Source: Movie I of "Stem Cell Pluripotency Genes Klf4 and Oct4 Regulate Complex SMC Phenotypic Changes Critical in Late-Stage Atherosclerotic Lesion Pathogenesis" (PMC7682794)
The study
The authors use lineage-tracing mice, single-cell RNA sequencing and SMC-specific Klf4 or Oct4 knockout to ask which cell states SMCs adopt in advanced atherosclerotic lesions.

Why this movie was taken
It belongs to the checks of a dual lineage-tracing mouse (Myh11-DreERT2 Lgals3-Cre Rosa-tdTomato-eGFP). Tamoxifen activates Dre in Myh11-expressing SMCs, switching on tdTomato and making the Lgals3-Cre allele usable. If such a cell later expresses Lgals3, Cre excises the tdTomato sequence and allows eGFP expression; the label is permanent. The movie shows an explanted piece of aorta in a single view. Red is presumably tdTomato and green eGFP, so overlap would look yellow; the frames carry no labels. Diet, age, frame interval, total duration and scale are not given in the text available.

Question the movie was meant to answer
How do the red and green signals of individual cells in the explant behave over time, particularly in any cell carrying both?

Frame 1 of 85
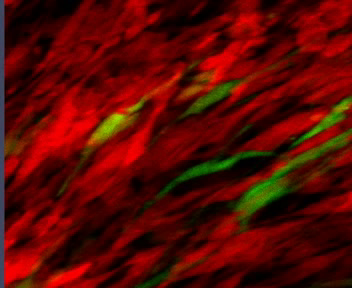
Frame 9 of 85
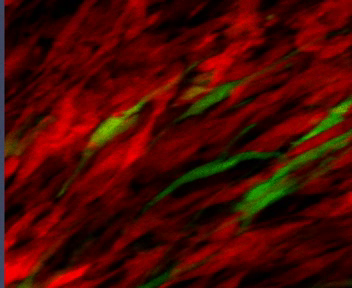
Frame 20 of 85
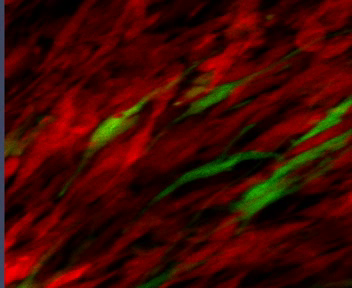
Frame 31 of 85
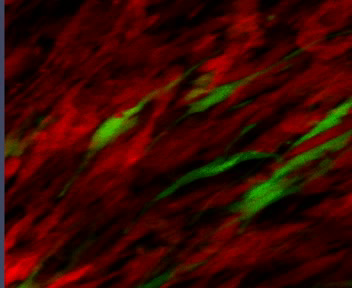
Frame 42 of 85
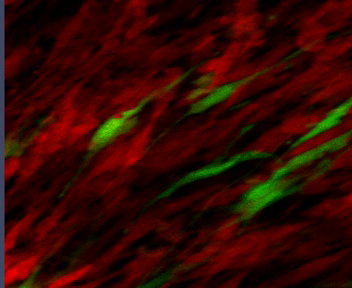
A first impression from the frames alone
The apparent tdTomato-to-eGFP switch mostly tracks a fade shared by the whole tissue. Seen: the spindle cell moves from mixed signal to mainly eGFP, but its eGFP does not clearly rise. My earlier measurements put its tdTomato at about a third of the start by frame 81, against about 43-47% in tdTomato-only cells, which gain no eGFP. Known: excision should remove tdTomato only in recombined cells, and the remaining protein fades by turnover or dilution. Inference: bleaching explains most of the shift. Only a late excess, mostly in the last two new images, is left for real clearance or for overlapping cells moving away. This affects whether the movie can be read as a live transition.

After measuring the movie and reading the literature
Red-to-green colour switch is mostly shared fading
In two films offered as evidence that artery muscle cells lose a red label after switching on a green one, neighbouring cells that never turn green lose most of the same red, so the colour change is largely a fade shared by the whole tissue, probably caused by the imaging light, although a small extra loss in the switched cells cannot be ruled out.

What could not be tested comes first. The cause of the fade needs the same elapsed time at low light, a tdTomato-only explant filmed identically, measured crosstalk and z-stacks. None is available, so photobleaching is an inference. A test that came out partly against a fade-only reading is also given below.

In this mouse, a smooth muscle cell that switches on Lgals3 should stop making tdTomato and start making eGFP. The paper presents two explant movies as double-positive cells losing tdTomato. The question is whether those cells lose red faster than neighbours that never switched.

Mostly the neighbours fade too. Over 16 distinct images, red-only tissue in the main movie falls to 0.44, evenly across the field and at all starting brightnesses. The spindle cell falls to 0.39 raw, or 0.33 if 10% of its green is treated as crosstalk. In the second movie red-only tissue falls to 0.60. Across 16 double cells in the two movies, the shared fade is more than half of the red-to-green shift in 16 of 16 at 0-6% crosstalk, and 15 of 16 at 10-15%. No new green cell appears in either movie, with a detector that found 50 of 50 injected cells in each. Summed green fell in 12 of 16 double cells and rose by up to 12% in 4.

The shared fade is not shown to be everything. Without crosstalk correction, 8 of 16 double cells lose more red than the fade, as chance would give. With 6% correction it is 13 of 16, and by red/green 15 of 16. Tracked windows give 15 of 16 below the red-only median. Fitting fade plus crosstalk mostly returned too little or negative crosstalk, as a real extra loss would. A minor component of true clearance, or a colour-decoding error, remains possible. The spindle's step in its last two images is patchy and coincides with retracting neighbours, so overlap or movement is likelier there.

For the cause, the slowing decline, relative sparing of green, and retracting, beading cells fit light damage and bleaching. tdTomato bleached rapidly in laser scanning of a fungus, and strong light makes cultured cells retract. Falling laser output is not excluded.

The source paper, in the text, six figures and supplement passages viewed, does not report the shared fade. Its static Cre-negative explant controls for false green, not for fading. The conclusion is limited to these two movies: alone, they do not establish a live red-to-green transition. The paper's sections and cytometry are unaffected.

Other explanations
1. Real extra clearance of tdTomato after excision, added to the fade. For: counts and fit above. Against: without crosstalk subtraction raw red is 8 of 16 below the fade; at 6% crosstalk only 0 of 5 and 2 of 11 cells lie below the 5th percentile of red-only patches. About 30% for some real component, about 5% for a dominant one.
2. Crosstalk, codec and colour-display error creating the small excess. For: excess grows steadily with the assumed crosstalk. Against: raw red/green is already low in 11 of 16. About 45% as the main source of the excess.
3. Overlapping red cells or movement, for the spindle's late step. For: about 0.1 of reference lost in two images with steady green; uneven, one end quarter 0.97, middle quarters 0.81-0.86; neighbours retract. Against: single projected view, no z-data. About 60%.
4. Falling red laser or detector output. Would also be multiplicative. Against: the two movies fade differently; but simultaneous recording is not established. About 15%.
5. Focus drift: fine contrast rises in both channels rather than falls. About 5%.
6. Falling expression, leakage or cell death: cells retract, but green in double cells mostly persists. About 5%.

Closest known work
Nearest: PMC7682794 (opened), the same movies, read as red loss in transitioning cells. Left as new: only the comparison with red-only neighbours, showing that most of that loss is shared; a methodological caveat, not new biology.
PMC4502450 (opened): tdTomato rapidly photobleached in laser scanning, mCherry decaying 3-5 times slower, but tdTomato more stable than mCherry in epifluorescence; fungus, and I saw no tdTomato-eGFP rate comparison.
PMC8775990 (opened): tdTomato multiphoton bleaching depends steeply on power and wavelength; it also cites EGFP bleaching faster than tdRFP in one setting, so red need not fade first.
PMC4971503 (opened): strong light bleaches EGFP and makes CHO cells retract and round up.
PMC7871415 (not opened, search abstract): bleach correction for time-lapses.
No re-analysis of these movies found in seven searches.

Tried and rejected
- 85 frames as independent samples: rejected, 16 distinct images.
- Surround-ring reference: in the main movie 5 of 5 double cells ended below their ring (0.80-0.91), against my reading; in the second 6 of 11 (range 0.63-1.77). Too scattered to rely on, reported for balance.
- My first draft rested on two isolated cells (c14, c19; red/green 0.95 of fade). In tracked windows the same cells are at percentiles 3 and 19 of red-only spots, so they no longer carry the claim; all 16 cells are counted instead.
- A check quarter analysis: drift sign wrong by its own check (0.71 vs 0.85); discarded, redone in a check.
- Fixed crosstalk value: replaced by a 0-15% range.
- Fade-plus-crosstalk fit: mostly gave too little or negative crosstalk; poorly constrained, counted against a fade-only account.
- Multiphoton bleaching literature as proof: rejected, imaging mode unknown.

